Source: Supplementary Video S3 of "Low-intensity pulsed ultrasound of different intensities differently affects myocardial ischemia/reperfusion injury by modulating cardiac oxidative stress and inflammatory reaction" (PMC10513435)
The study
The authors apply LIPUS at 0.1, 0.5 or 2.5 W/cm² to rats with or without myocardial ischemia/reperfusion, and to cultured human pluripotent stem cell-derived cardiomyocytes (hPSC-CMs) with or without simulated ischemia/reperfusion, and measure injury, cell death, inflammation and oxidative stress.

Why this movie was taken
It is one of eight movies, one per culture group. This is the C-LIPUS0.5 group: control hPSC-CMs kept in normal oxygen (sham for simulated ischemia/reperfusion) and given LIPUS at 0.5 W/cm² (1.0 MHz, 100 Hz repeat frequency, 20% duty cycle, 20 min on days 1, 3 and 5) through the base of the dish. Single panel, transmitted light microscopy, no stain or fluorescent marker; grey levels show cell outlines and texture only. Scale bar 100 µm. No clock is printed; frame interval and day of filming are not stated. The group name comes from the caption, not from a label in the frames.

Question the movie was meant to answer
What do the cells look like and what movement, if any, do they show after this treatment, as a sign of their viability?

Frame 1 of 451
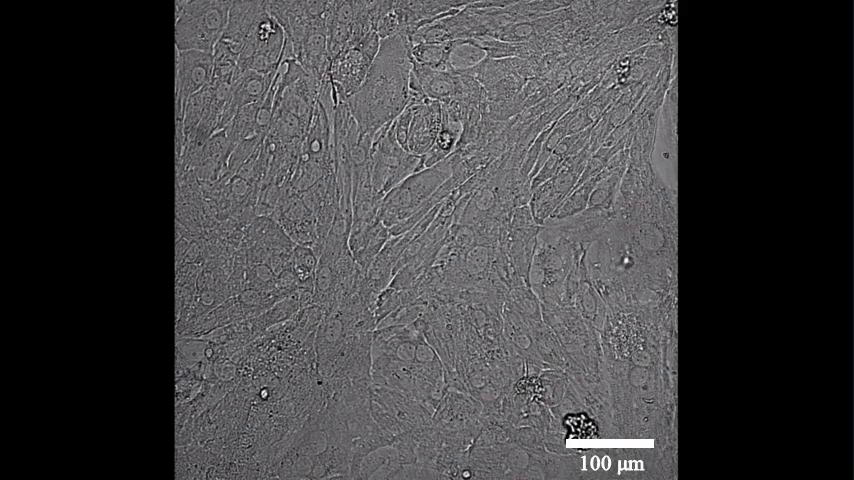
These human stem cell-derived cardiomyocytes have settled into a nearly continuous, well-attached sheet. Most lie so flat that their oval nuclei and nucleoli show through thin cytoplasm. One cell in the lower half may hold two nuclei, although without a marker they could belong to neighbours; binucleation is a mark of mature myocytes that stem cell-derived ones usually lack (PMC9795728). Bundles of elongated cells lie side by side with sharply refracting borders, while neighbours are broad and spread; some of those could be non-myocytes.

In such cultures, immature myocytes typically fire spontaneously. Each action potential lets calcium in, the sarcoplasmic reticulum releases more, and myosin pulls on actin until calcium is pumped away. Gap junctions pass the excitation on, and adhesion junctions pass on the pull, so a connected sheet can twitch together. Sustained beating needs ATP, ion gradients and intact membranes, which makes it a useful, though indirect, sign of viability.

The experiment asks whether 0.5 W/cm² ultrasound leaves normally oxygenated cells intact and moving. Structurally they look healthy: there is no widespread rounding, blebbing or detachment. A few dark, granular clumps are probably dead cells or debris, and granular patches around some nuclei may be vesicles or lipid droplets. One still frame cannot show whether the sheet contracts; that needs repeated shortening and relaxation in later frames.

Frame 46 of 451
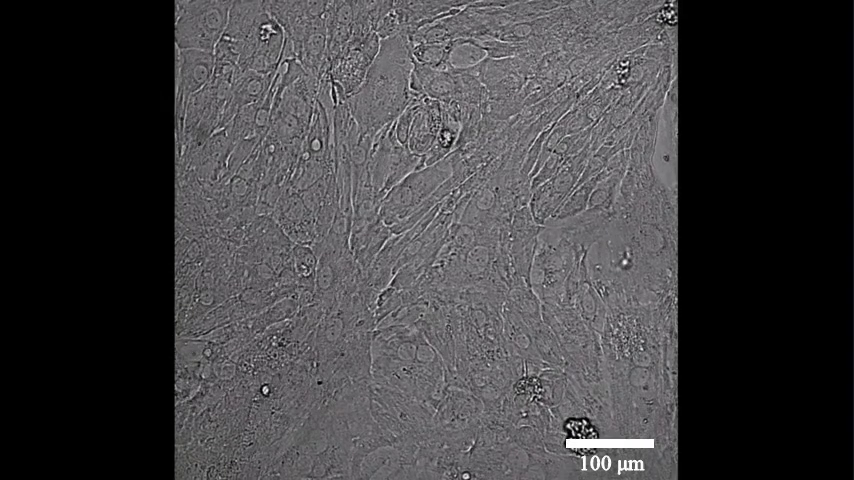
The sheet is contracting and relaxing. The cells shorten at frame 15, lengthen again from 18, are still about 2 µm short at 23 and rest through 31 and 39, then shorten again from frame 45. Toward the lower left, a refractile body on the sheet moves 4–5 µm and returns, while the dark clump beside the scale bar is pulled about 5 µm the opposite way, outward, at the same moments. Opposed, reversible movement cannot be stage drift. It fits myocytes shortening and tugging on neighbours, with the clumps carried passively, so these may be dead remnants riding on live cells.

Excitation probably spreads through gap junctions, since separated regions shift in the same frames. Calcium removal and elastic recoil of the stretched cells and their attachments would restore length. Some areas barely move, perhaps because pulls balance there or the cells are non-myocytes. The two contractions, 30 frames apart, are not identical so far: the elongated bundle beside the broad, flat cell buckles into dark creases at frame 16 but not at 46. Those cells may have joined only the first beat, or the second may not have peaked yet. An unknown frame interval prevents a rate in beats per minute.

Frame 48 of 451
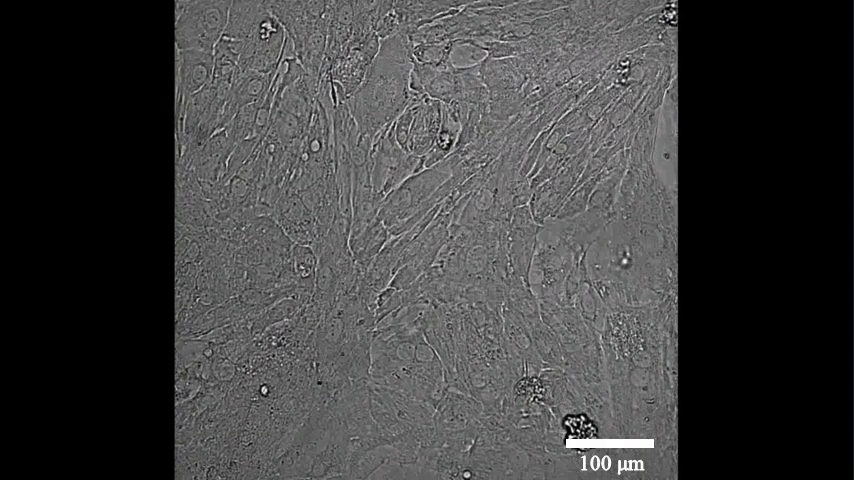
The sheet has begun to let go in some places while other cells stay shortened. On the lower-left myocytes the refractile body remains about 4 µm from rest, so calcium there is probably still high enough to keep myosin on actin. The clump beside the scale bar, pulled about 5 µm outward at frame 46, slides back to within about a micrometre of its resting place, and the dark clump on the folded cell near the upper middle recoils about 3 µm. The granular clump just above the scale-bar clump moves less than a micrometre, so the margin's recoil is local rather than drift.

Regions slightly out of step would explain this. The cells that had pulled that margin outward are probably already relaxing, or the cells on its inner side are starting to win the contest of pulls; one step of two frames cannot separate these. The elongated bundle still shows no dark creases, so it seems to have contributed little to this beat. Cell borders stay attached throughout, so the junctions and anchorage carry the load without visible tearing.

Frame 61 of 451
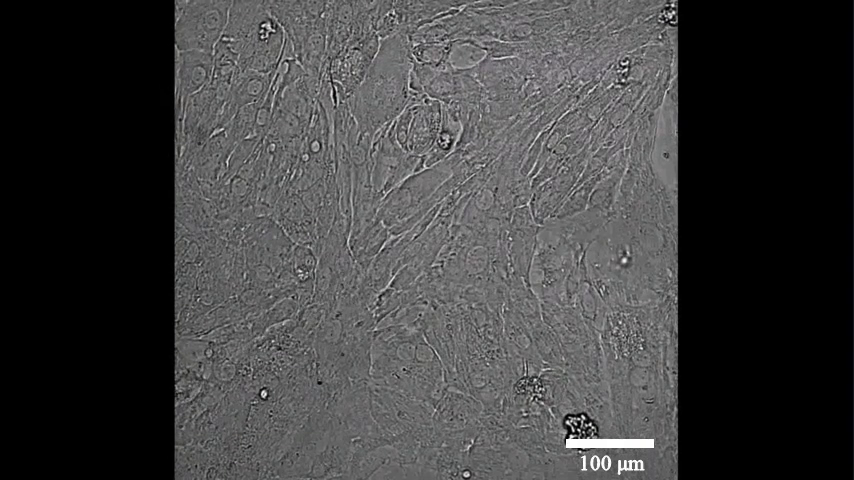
The sheet has finished a contraction and is resting again. Toward the lower left the myocytes are still shortened at frame 52, have lengthened by frame 55, and stay still through 61. The refractile body they carry slides back about 3 µm between 52 and 55, completing a return of about 4 µm, and the granules beside a nucleus higher up move the same way, so the whole neighbourhood relaxes together. The calcium pumps (SERCA and the sodium-calcium exchanger) have probably lowered calcium, letting myosin release actin while stretched cells and attachments recoil.

The clump beside the scale bar stays close to its frame-48 position, so its earlier slide was that side relaxing first. The folded cell near the upper middle is meanwhile carried about 2.5 µm past its resting place at 52 and returns by 61, as expected if it had relaxed and was stretched by neighbours that were still shortened. Relaxation therefore seems to finish at different times across the sheet, perhaps because of conduction delay or differing calcium handling or load. Return to the same layout, without visible tearing or detachment, supports intact, energised cells, but this movie alone cannot credit the ultrasound.

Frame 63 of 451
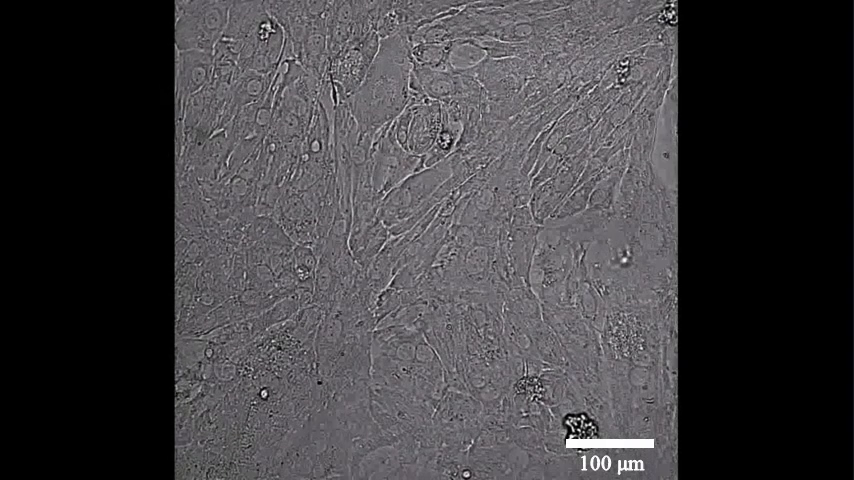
The myocytes stay relaxed between beats. The refractile body on the lower-left cells, the clump beside the scale bar and the dark speck on the broad cell at the right edge all keep their places, and the side-by-side elongated cells neither shorten nor bow. Nuclei and cell borders look crisper in the last frame, but all at once and without moving, which fits a refresh of the video compression rather than a change in the cells.

With cytosolic calcium presumably low, few myosin heads should be pulling on actin, so passive elasticity and adhesions would hold the sheet's shape. Mechanical quiet need not mean electrical quiet: in other hPSC-CM cultures, weak inward-rectifier potassium current, pacemaker (HCN) current and sodium-calcium exchange let the membrane drift toward the next action potential during such pauses. Transmitted light cannot show whether that is happening here.

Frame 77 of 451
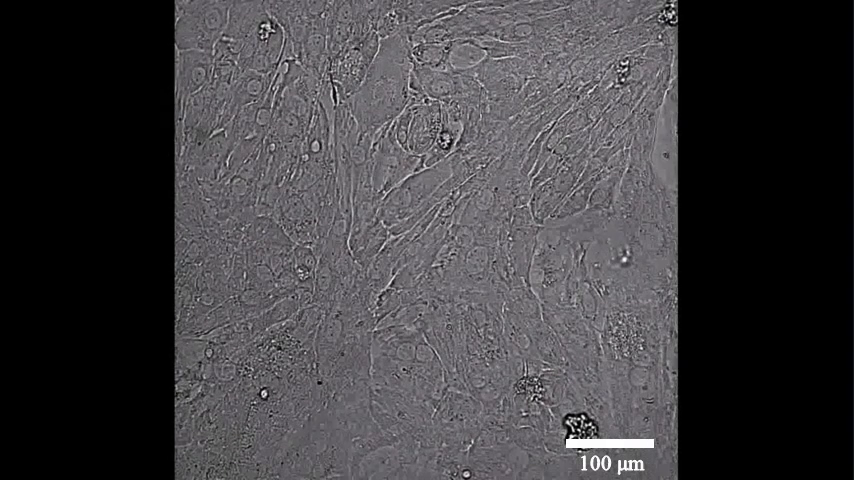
The myocytes remain in the relaxed phase: the refractile body on the lower-left cells, the granular clumps near the scale bar and the borders of the elongated cells all hold their places through frame 77. The last contraction was visible from frame 46 to 52, so a similar beat would be unlikely to hide in the gaps of five frames or fewer sampled here, although a very brief twitch could.

The sheet has therefore probably rested since about frame 55, longer than it visibly contracted. Such a long pause fits cells that clear calcium well between beats, since poor clearance would tend to leave them partly shortened or twitching irregularly. The pause length is probably set by how slowly the pacemaking cells drift back to threshold. The next contraction will show whether the rhythm is regular; quiet at this point is not evidence of failing cells, as the borders and attachments remain intact.

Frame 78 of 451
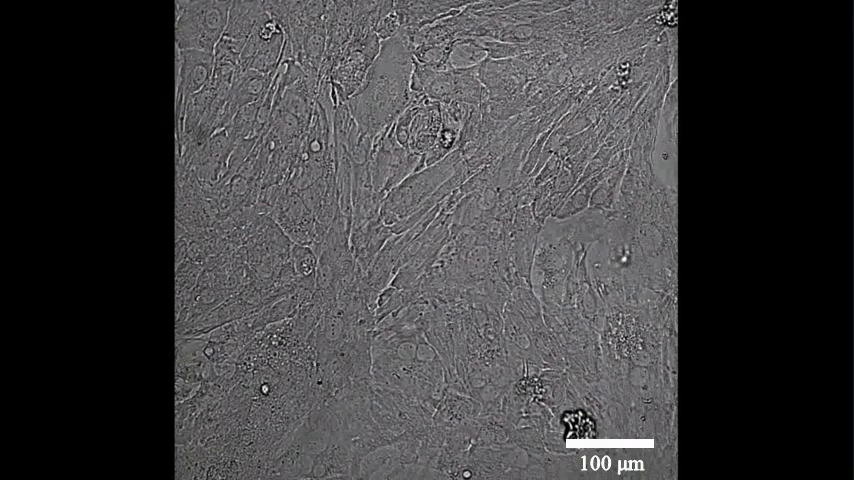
The resting myocytes fire and shorten again, and the pull appears across the sheet within a single frame. The granular cell left of centre is drawn several micrometres up and inward, the refractile body on the lower-left cells rides 5–6 µm the same way, and the upper-left clump shifts about 4.5 µm toward the middle. The elongated bundle beside the broad, flat cell buckles into dark creases and draws the clump at its far end about 3 µm toward it. Opposed movements like these are convergent shortening rather than drift.

Such an abrupt, shared start suggests gap junctions spread the action potential faster than the frames resolve, releasing calcium nearly together, although video compression may have held back the first small movement. Onset looks faster than the earlier relaxation, as expected when calcium release outpaces its removal.

Onsets at 15, 45 and 78 lie 30–33 frames apart, supporting a steady, well-recovered rhythm. The pattern of pull is less steady. The bundle buckled at frame 16 but not at 46, and the clump beside the scale bar moves about 5 µm upward and inward now, although it went outward in both earlier beats. Some cell groups may therefore contribute to certain beats only.

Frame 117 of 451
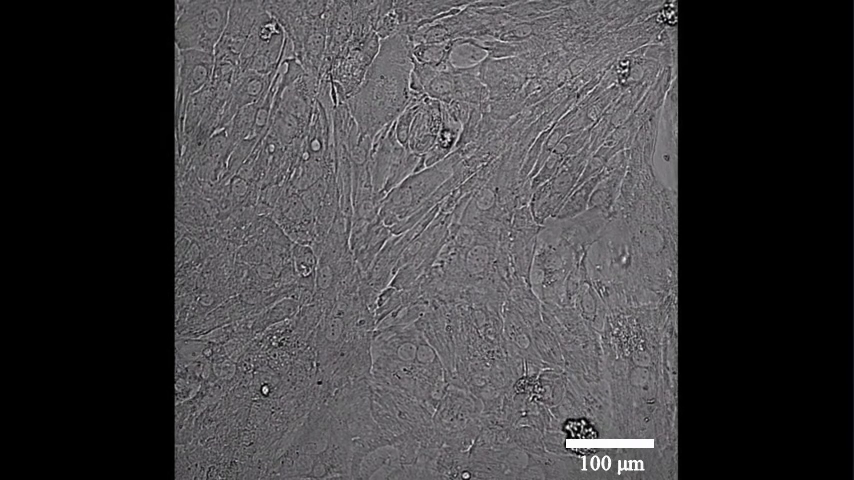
The sheet has completed one beat, rested and begun another, but with a different pattern of pull. On the lower-left myocytes, the refractile body is about halfway back at frame 85 and fully back by 91, holds through 113, then rides 4–5 µm up and inward again by 117. This slower return after an abrupt onset fits calcium being removed more slowly than it is released. The new contraction starts at 114, 36 frames after the last, so with earlier intervals of 30 and 33 one pacemaking region probably drives a fairly regular rhythm.

The clump beside the scale bar now moves about 6 µm outward, as at 15 and 45, whereas in the beat at 78 it was pulled inward and then returned, with no outward phase. Its direction therefore differs between beats rather than following one fixed sequence. The elongated bundle also stays smooth, although the lower-left cells are well shortened. It has buckled in the first and third contractions and not in the second and fourth. Those myocytes may be excited only on alternate beats, or release less calcium on every other one. Attachments remain intact.

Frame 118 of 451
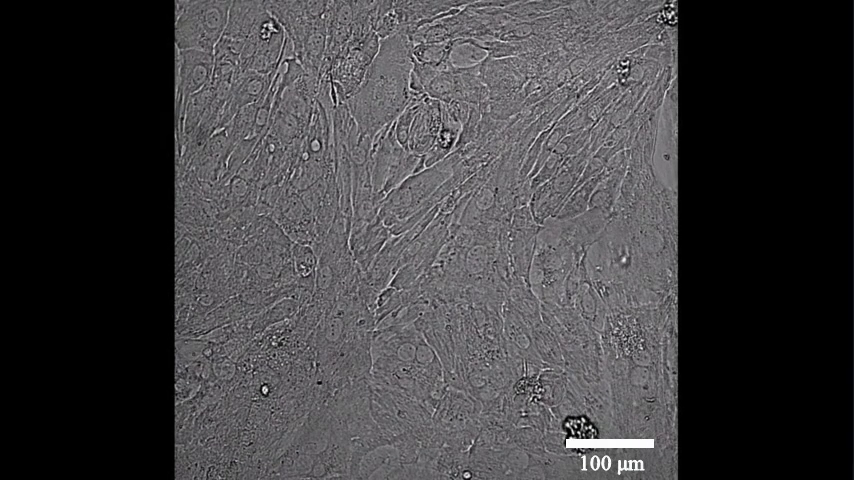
The sheet is still shortened about four frames into this beat, but its lower-right margin has begun to move differently from the rest. The refractile body on the lower-left myocytes stays where the contraction carried it, so those cells probably still have enough calcium to keep myosin engaged. The clump beside the scale bar, pulled outward at frame 117, slides back inward by 2–3 µm, and small specks on the nearby cells shift by less than a micrometre. The bright body on the broad, flat cell and the nuclei near the sheet's centre barely move, so the change is local rather than stage drift.

The same early recoil from an outward pull occurred between frames 46 and 48, so on beats of this kind the margin appears to repeat its own mechanical pattern. Its myocytes may relax earlier, or interior cells may be gaining the upper hand in the pull; one small step cannot separate these. The elongated bundle still shows no creases, so it has not merely started late. Cell borders remain attached.

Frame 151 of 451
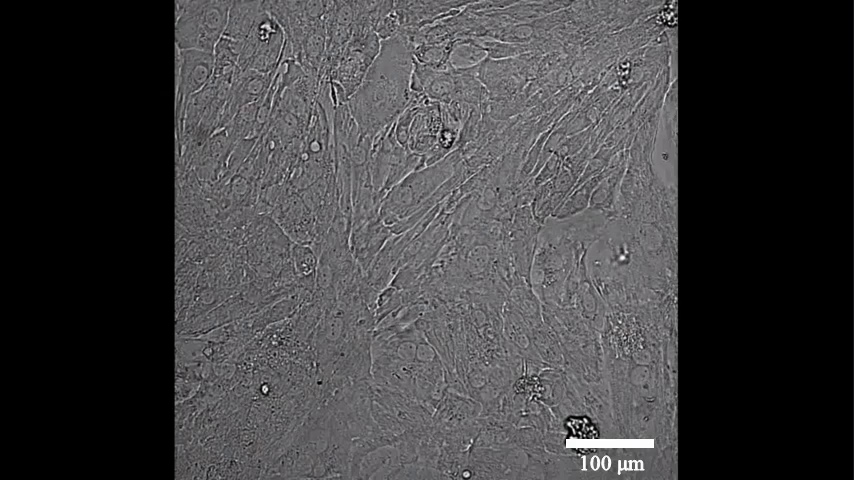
The sheet relaxes, rests and fires again, and the elongated myocytes beside the broad, flat cell now buckle as they shorten along their own axis. The refractile body on the lower-left myocytes returns to rest by frame 123 and holds through 145, then is drawn about 5 µm up and inward from 148 to 151. In the elongated bundle, the clump at the far end is drawn about 3 µm toward it and the end anchored at the broad cell gives by little more than a micrometre, so the bundle pulls inward from both ends. Dark creases appear among these cells, probably where membrane and cytoplasm buckle as the filaments slide, and the broad cell's upper edge follows by 1–2 µm.

The bundle has now buckled at 16, 78 and 151 but not at 46 or 117, so it seems to join every other beat. It may be a poorly coupled group that cannot follow each action potential, or a group whose calcium release alternates between strong and weak. The clump beside the scale bar is pulled outward about 3 µm.

Onsets at 15, 45, 78, 114 and 148 average 33 frames apart. One dominant pacemaking region probably still sets the pace.

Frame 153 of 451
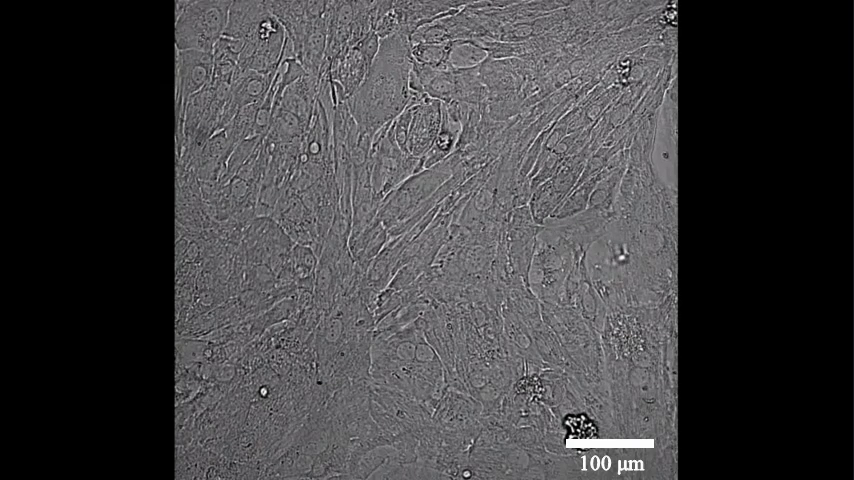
The myocytes have begun to relax, apparently across most of the sheet at once. Calcium is probably falling as SERCA and the sodium-calcium exchanger clear it, so fewer myosin heads hold actin and stretched neighbours pull the cells back out. The refractile body on the lower-left myocytes slides about 3 µm down and outward, half of its way to rest. The elongated cells beside the broad, flat cell lose their dark creases, their borders straighten and nuclei reappear between them, which supports reading the creases as reversible buckling. Both ends of that bundle are already back at rest, so it finishes ahead of the lower-left cells.

The folded cell near the upper middle also opens out, its dark clump moving about 4 µm and slightly past its resting place, probably because the cell is already slack while neighbours still pull. The clump beside the scale bar slides inward by about 2 µm, almost to rest. Because the lower-left cells lengthen at the same time here, local relaxation now seems likelier than interior cells overpowering that margin.

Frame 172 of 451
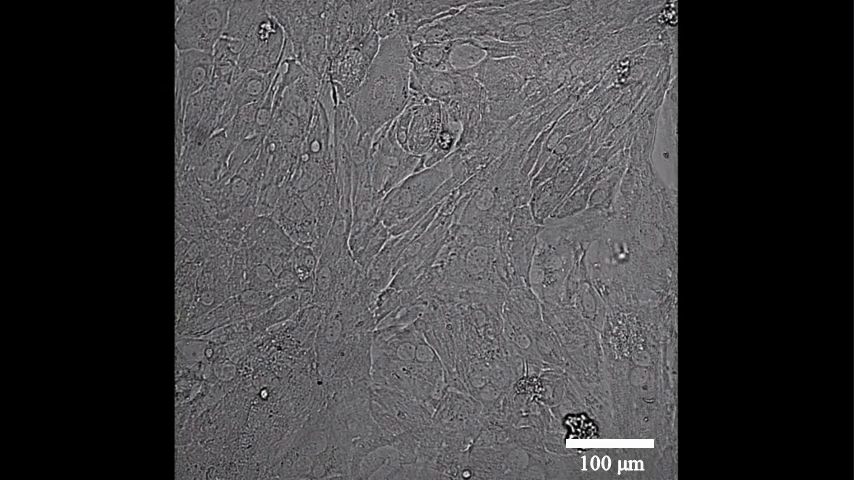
The myocytes finish relaxing and then rest, with no new beat visible by frame 172. The refractile body on the lower-left cells covers its last 3 µm by about frame 159, swinging slightly past rest before it settles. The folded cell near the upper middle is stretched about a micrometre further by 157, then returns, and the clump beside the scale bar keeps its place. That small overshoot fits elastic recoil: cells that let go last also stop pulling last, and the sheet then settles to its unloaded shape.

Calcium is probably low enough for few myosin heads to hold actin, leaving passive tension and attachments to set cell shape. Nuclei and granules look crisper without moving, as after an earlier compression refresh. The elongated bundle shows no further change, which agrees with its earlier relaxation.

The onset at 148 and cycles of 30–36 frames put the next beat near 178–184, so this pause fits the established rhythm rather than failure.

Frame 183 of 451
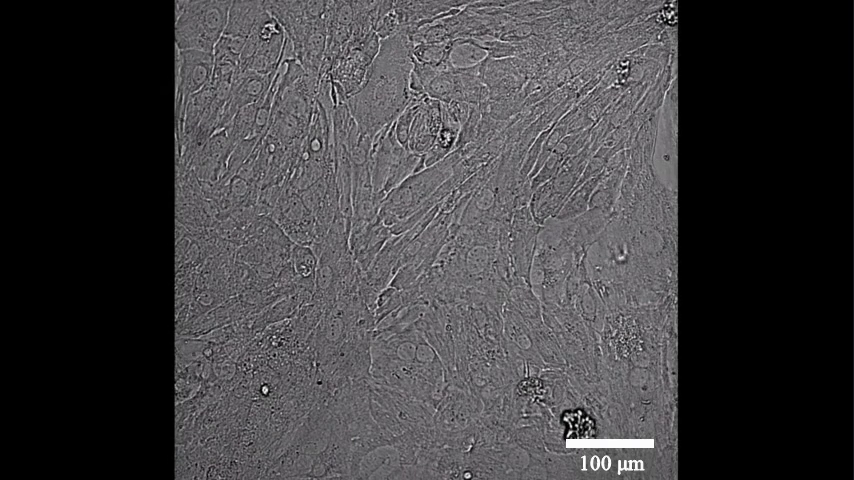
The myocytes rest through frame 182, then fire and shorten at 183, within the predicted window. The lower-left cells carry the refractile body about 4.5 µm upward, the granular cell left of centre is drawn up, and the upper-left clump shifts about 3 µm toward the middle. Onsets at 78, 114, 148 and 183 lie 34–36 frames apart, strengthening the case for one stable pacemaking region.

The clump beside the scale bar moves about 6 µm upward and inward, while the granular clump just above it moves about 2 µm the opposite way, so the cells between them are probably shortening. This happened at 78 too, but the beats at 15, 45, 114 and 148 pulled the clump outward. The inward pull has therefore come on the third and sixth contractions only. A small group there may be excitable or strong enough only on every third beat; six beats are few, so this is tentative.

The elongated bundle stays smooth, as on the second and fourth beats, although at 78, caught equally close to onset, it was already buckled. Its every-other-beat pattern holds.

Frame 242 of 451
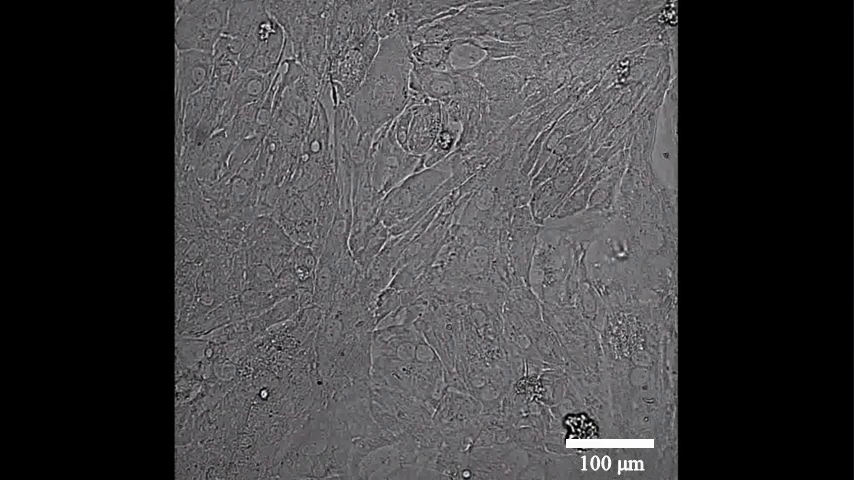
The sheet relaxes from the frame-183 contraction, fires again and is resting by frame 242. The refractile body on the lower-left myocytes is back at its resting position by 193 and stays there through 212. It is carried up and inward at 213, reaches about 5 µm by 219, is coming back at 222–223 and rests by 228, so this is one contraction.

The elongated bundle buckles again, with dark creases at 217–219 and the clump at its far end drawn about 2.5 µm toward it. It has now joined the odd-numbered beats and missed the even ones. The clump beside the scale bar is pulled about 5 µm outward and returns by 222, before the lower-left cells have finished relaxing.

The onset came 30 frames after the last, sooner than the previous three intervals of 34–36 but the same as the first one. Modest variation in when the pacemaking cells reach threshold would explain it. Relaxation still appears full, consistent with continued calcium clearance and viability. Meanwhile the bright body over the broad, flat cell has crept about 8 µm since the start without returning. It is probably loosely attached, so its stillness during beats says little about the cell below.

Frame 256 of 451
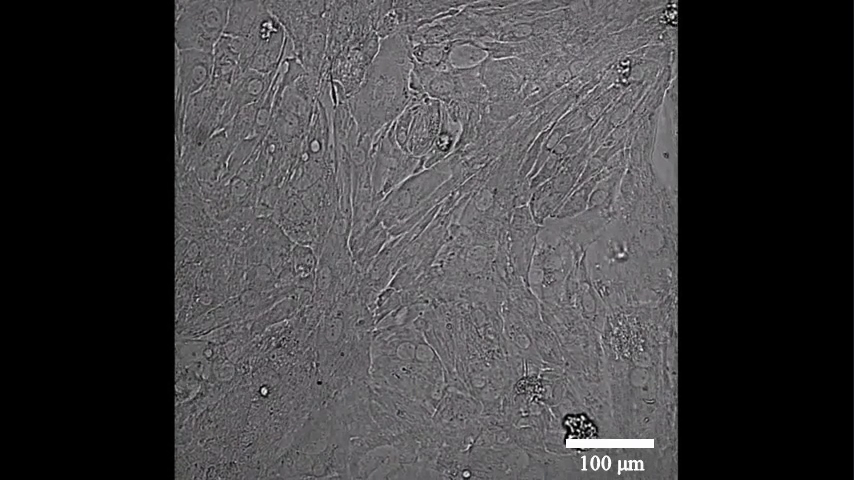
The sheet rests through frame 248, then fires at 249. The lower-left myocytes carry the refractile body about 4.5 µm upward by 252–253 and still hold it roughly 3 µm from rest at 256. The upper-left clump lies about 2 µm toward the middle. The clump beside the scale bar is pulled about 4 µm outward at 249–252, then slides back and is within a micrometre of rest by 256. That supports this margin slackening while the lower-left cells are still shortened. The folded cell is already stretched past its resting place, another sign that relaxation is under way.

The elongated bundle stays smooth, as on each earlier even-numbered beat, and the lower-left pull peaks below the 5 µm or more of the last beat. On every beat without the bundle the lower-left pull has been slightly smaller. Either the bundle adds tension to the whole sheet, or calcium release alternates widely. Alternating strong and weak contractions within individual cells are known in stem cell-derived cardiomyocytes given isoproterenol (PMC11666346); voltage or calcium is not visible here.

The interval since the last onset is 36 frames, within the range seen, so the rhythm has not sped up.

